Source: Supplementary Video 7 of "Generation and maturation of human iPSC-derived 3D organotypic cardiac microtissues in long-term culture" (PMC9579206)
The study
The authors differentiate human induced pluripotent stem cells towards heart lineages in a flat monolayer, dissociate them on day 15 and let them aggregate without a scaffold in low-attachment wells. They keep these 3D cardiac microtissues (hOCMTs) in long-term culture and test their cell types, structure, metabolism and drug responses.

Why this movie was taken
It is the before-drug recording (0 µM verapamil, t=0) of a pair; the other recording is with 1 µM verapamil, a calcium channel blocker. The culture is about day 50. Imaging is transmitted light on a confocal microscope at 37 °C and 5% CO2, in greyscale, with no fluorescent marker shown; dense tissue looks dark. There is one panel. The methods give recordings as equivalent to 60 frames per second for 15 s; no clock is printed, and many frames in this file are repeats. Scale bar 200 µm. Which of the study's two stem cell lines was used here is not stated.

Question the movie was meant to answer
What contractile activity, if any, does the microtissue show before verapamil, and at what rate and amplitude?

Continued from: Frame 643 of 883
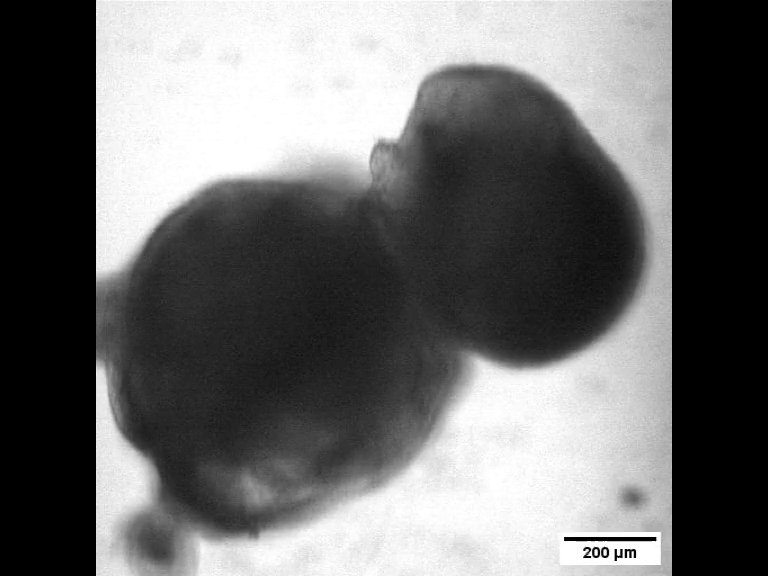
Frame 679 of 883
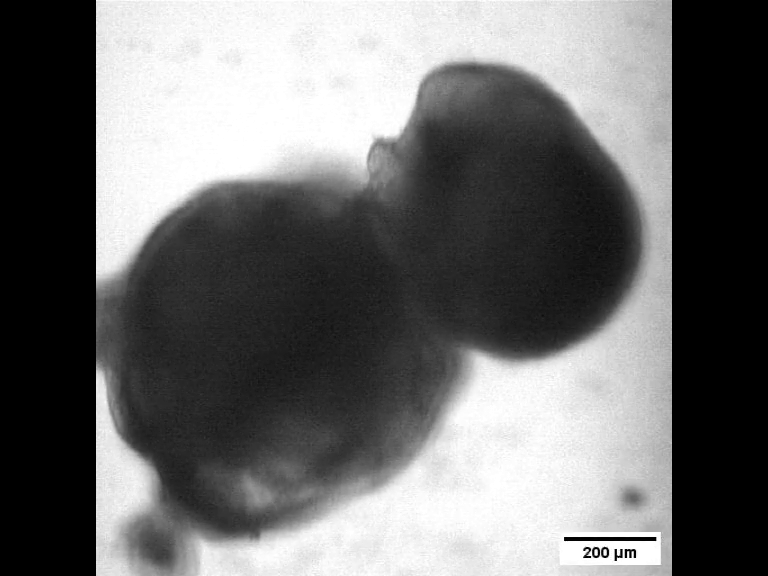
The microtissue rests, then fires its seventh twitch on schedule. The smaller lobe keeps its relaxed outline through frame 667, and by frame 673 its free lower border has moved by only about 4–5 µm. By frame 679 it has risen by about 15 µm and the outer side has moved inward by 7–11 µm. Most of this pull-up therefore takes about 0.1 s, as in the third beat, probably reflecting near-synchronous calcium release in coupled cardiomyocytes. The excursion already matches earlier beats, so the tissue shows no sign of fading force.

Six intervals now average about 104 frames, still 34–35 beats per minute, which fits one dominant pacemaking region capturing the lobe each cycle. The larger lobe's upper and lower edges both dip by about 4 µm as its partner's cap rises by about 5 µm. This again favours passive recoil, without excluding weak contraction inside.

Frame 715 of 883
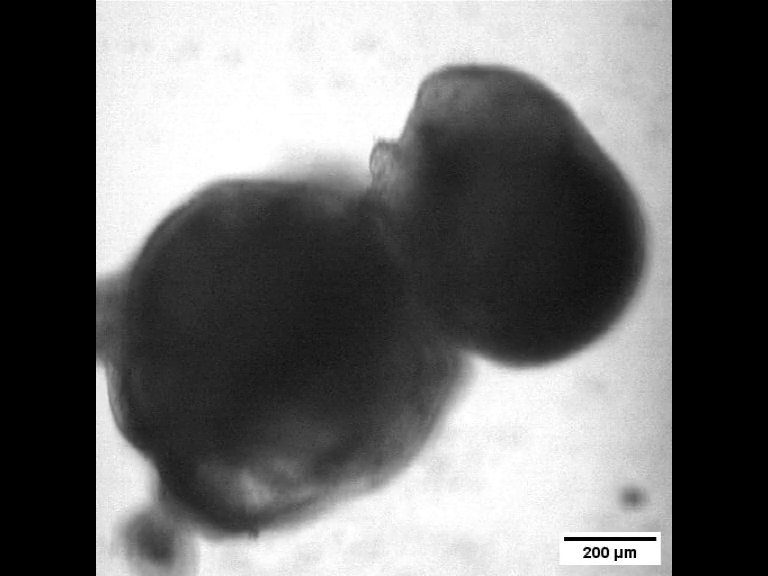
The microtissue completes its seventh twitch and returns to diastole, still at full strength. The smaller lobe has already given back about a third of its excursion by frame 685, so it stays near peak shortening for less than 0.1 s. Its free lower border then regains over 80% by frame 691 and is essentially back by frames 697–703, while the outer side moves out and the cap and bleb settle. Measured against the outline at frame 715, the pull-up was about 15 µm and the inward shift 7–11 µm, the same as in the earlier beats.

The short peak, with no sustained hold, suggests that calcium clearance overtakes L-type entry and store release soon after activation in most of the contracting cells, although calcium itself is not seen. The larger lobe's edges drift back up by about 4 µm, again favouring passive recoil. No after-contraction follows through frame 715; an eighth beat would be due near frames 770–785.

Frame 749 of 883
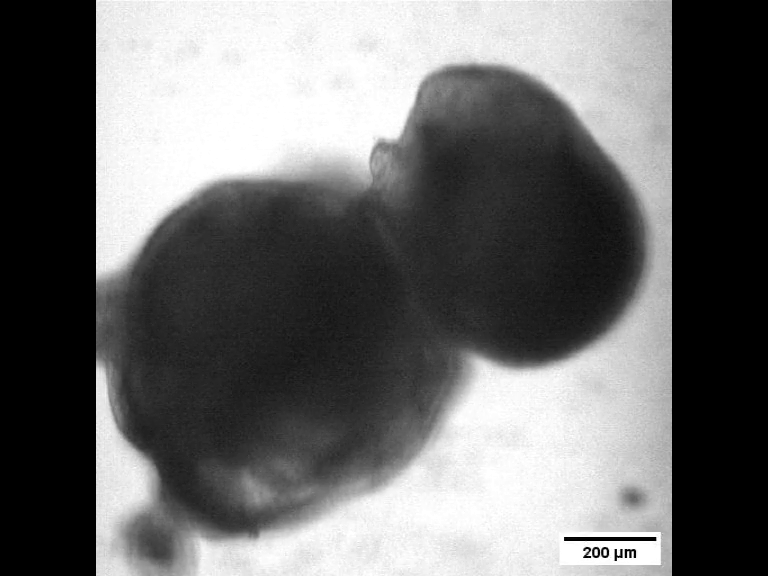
The microtissue stays in diastole throughout this 0.6 s. The smaller lobe's free border and outer side, the cleft bleb and the larger lobe all keep the outlines they had at frame 715, with no partial twitch or inward creep. Relaxation from the seventh beat was therefore already complete, and resting tension is steady, with cytosolic calcium probably low and pacemaking cells drifting silently towards threshold.

The lobe has now been still for about 0.8 s since frames 697–703, well within the roughly 1.2–1.3 s pauses between earlier beats. Stillness this long is thus normal for this tissue without drug. In the verapamil recording, only a pause clearly longer than that, or a smaller excursion, would suggest that blocking L-type channels had slowed pacemaking or weakened calcium-triggered contraction. The eighth beat is still due near frames 770–785, so the estimate of 34–35 beats per minute is unchanged.

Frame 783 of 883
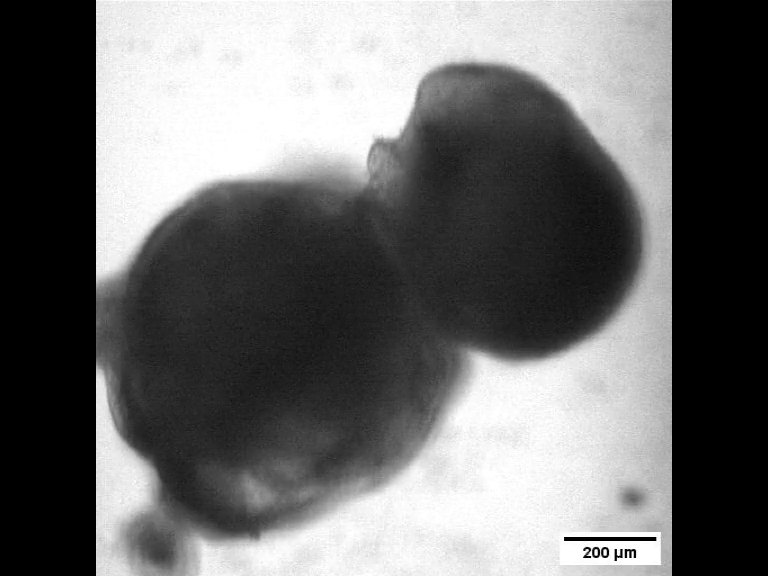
The microtissue rests, then fires its eighth twitch on schedule. The smaller lobe keeps its relaxed outline through frame 772, has begun shortening by frame 777, and by frame 783 its free lower border has risen by about 15 µm and its outer side has moved inward by about 9 µm. Even if the peak lies ahead, this excursion matches the earlier beats, so force is probably sustained, as expected if calcium stores refill in each diastole.

The first and eighth onsets are 719–733 frames apart, narrowing the mean cycle to about 103–105 frames, or 34–35 beats per minute at the stated timing. One fixed interval near 104 frames fits all eight onsets within the sampling, so any beat-to-beat irregularity is probably under 0.1–0.2 s. That favours a single dominant pacemaking region over competing ones.

The bleb is dragged toward the larger lobe, whose upper edge dips by about 5 µm as its partner's cap rises, again suggesting mostly passive displacement.

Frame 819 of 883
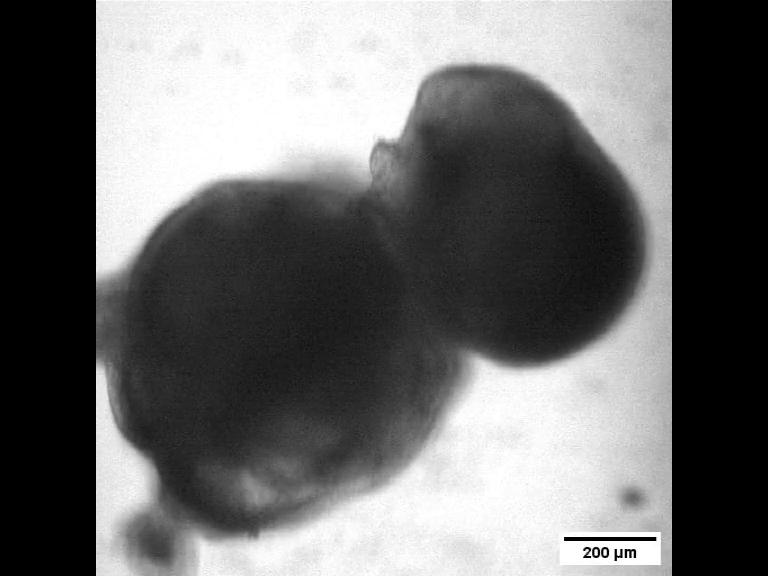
The microtissue completes its eighth twitch and returns to diastole, with relaxation as fast as in earlier beats. The smaller lobe's free lower border regains more than half its excursion by frame 789 and nearly all by frame 795, settling by about frames 801–807, 0.3–0.4 s after frame 783. Its outer side moves out, and the cap and bleb settle back.

With recovery so advanced by frame 789, the peak probably lay close to frame 783. Measured against the present resting outline, the pull-up was about 13–16 µm and the inward shift 7–9 µm. The eighth beat is therefore no weaker than the first, arguing against fatigue or progressive calcium-store depletion during this recording. Calcium clearance and elastic recoil again probably drive the return.

The larger lobe's upper edge drifts back up by a few micrometres, consistent with passive displacement. No after-contraction appears through frame 819. A ninth beat would be due near frames 875–882, at the very end of the movie.

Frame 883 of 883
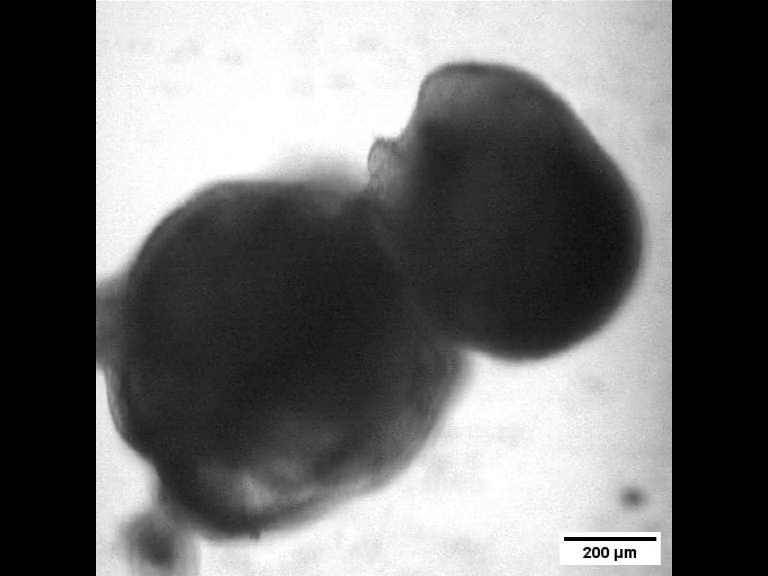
The microtissue rests, then starts its ninth twitch on schedule, and the recording ends before it relaxes. The smaller lobe keeps its relaxed outline through frame 872. By frame 883 its free lower border has risen by about 10–13 µm and its outer side has moved inward by about 9 µm, while the cap rises and the bleb is dragged toward the larger lobe. Because the peak may lie beyond the last frame, the slightly smaller rise is not evidence of weakening.

Nine onsets in about 14.7 s keep the mean cycle near 103–105 frames, a drug-free baseline of 34–35 beats per minute at the stated timing, with peak excursions of roughly 13–17 µm. This steadiness probably reflects one dominant pacemaking region and full calcium-store refilling between beats. The larger lobe's upper edge again dips only a few micrometres, so passive displacement remains likelier than beating of its own. Against this baseline, L-type channel block by verapamil would be expected to reduce excursion, and perhaps alter rate, but this movie does not test that.

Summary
This roughly 50-day microtissue is probably a mix of cardiomyocytes and non-muscle cells, and it beats without a stimulus. In cardiomyocytes generally, pacemaking cells depolarise to threshold, L-type calcium entry triggers store release, gap junctions spread the impulse, and calcium clearance lets sarcomeres re-lengthen. Only the resulting movement is visible here.

The smaller lobe contracts near 0.9, 2.6, 4.4, 6.1, 7.9, 9.6, 11.3 and 13.0 s, and the movie ends at 14.7 s during a ninth contraction. Each beat pulls its free border up within about 0.15 s. Half of the excursion is recovered about 0.13 s after the peak and 90% by 0.4–0.5 s after onset, followed by a slow tail of about 1 µm. The lobe then rests for about 1.2 s or more and returns to the same outline, with no after-contraction.

The larger lobe shifts by only a few micrometres. It turns by about 1° and moves by about 4 µm as a unit, so it is probably swung by its neighbour. Stable beats suggest one dominant pacemaking region and adequate calcium-store refilling.

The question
The microtissue beats spontaneously and regularly before verapamil, with eight complete beats and a ninth begun. Intervals are about 101–107 frames, or 1.7–1.8 s, giving 34–35 beats per minute at the stated 60 frames per second. Peak excursion is 15–16 µm at the lowest point of the smaller lobe's free border, nearly constant from beat to beat, and 7–11 µm at its outer side, depending on the level. Frames 1 and 227 show rest; 469, 679 and 883 show contraction.

Much of that excursion is displacement. The opposite cap moves outward by about 5.5 µm, so the lobe's net shortening is about 10 µm, or 1.5% of its length. For comparison, single iPSC-derived cardiomyocytes are reported to shorten by about 2% (PMC8617339).

The movie answers clearly for activity and rate, given the timing, but only partly for amplitude: it measures edge displacement, not force. On its own it says nothing about verapamil's effect. Other engineered heart tissues lose force at 0.03–0.1 µM verapamil (PMC10352809), and the paired 1 µM recording shows no twitch.

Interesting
The two lobes contribute unequally. During beats the outline of the larger lobe fits a rigid turn and shift, with in-plane shortening of no more than about 0.1–0.2%, whereas the smaller lobe shortens by about 1.5%. The larger lobe may have fewer cardiomyocytes, be stiffer or be poorly coupled. I am fairly confident that its movement is mostly passive, though local contraction deep inside or out of the plane would not show. Calcium imaging of both lobes, or recording them after separation, would test this, with troponin staining to locate muscle.

The smaller lobe's paler cap rises while the opposite border pulls up. The cap may be non-contractile tissue carried by muscle below, with the movement reflecting uneven muscle or attachment to the larger lobe. My confidence is low. Sections stained for troponin, vimentin and collagen would help, as would strain mapping in three dimensions.

Beat intervals vary by about 2%, or a few hundredths of a second. This is more than the error in timing a beat, because separate borders agree on it, but it is small. Such a steady, slow rhythm suggests a single stable pacemaker, with moderate confidence. Fast voltage imaging could locate it, and ivabradine or ryanodine could separate pacemaker-current from calcium-store contributions.

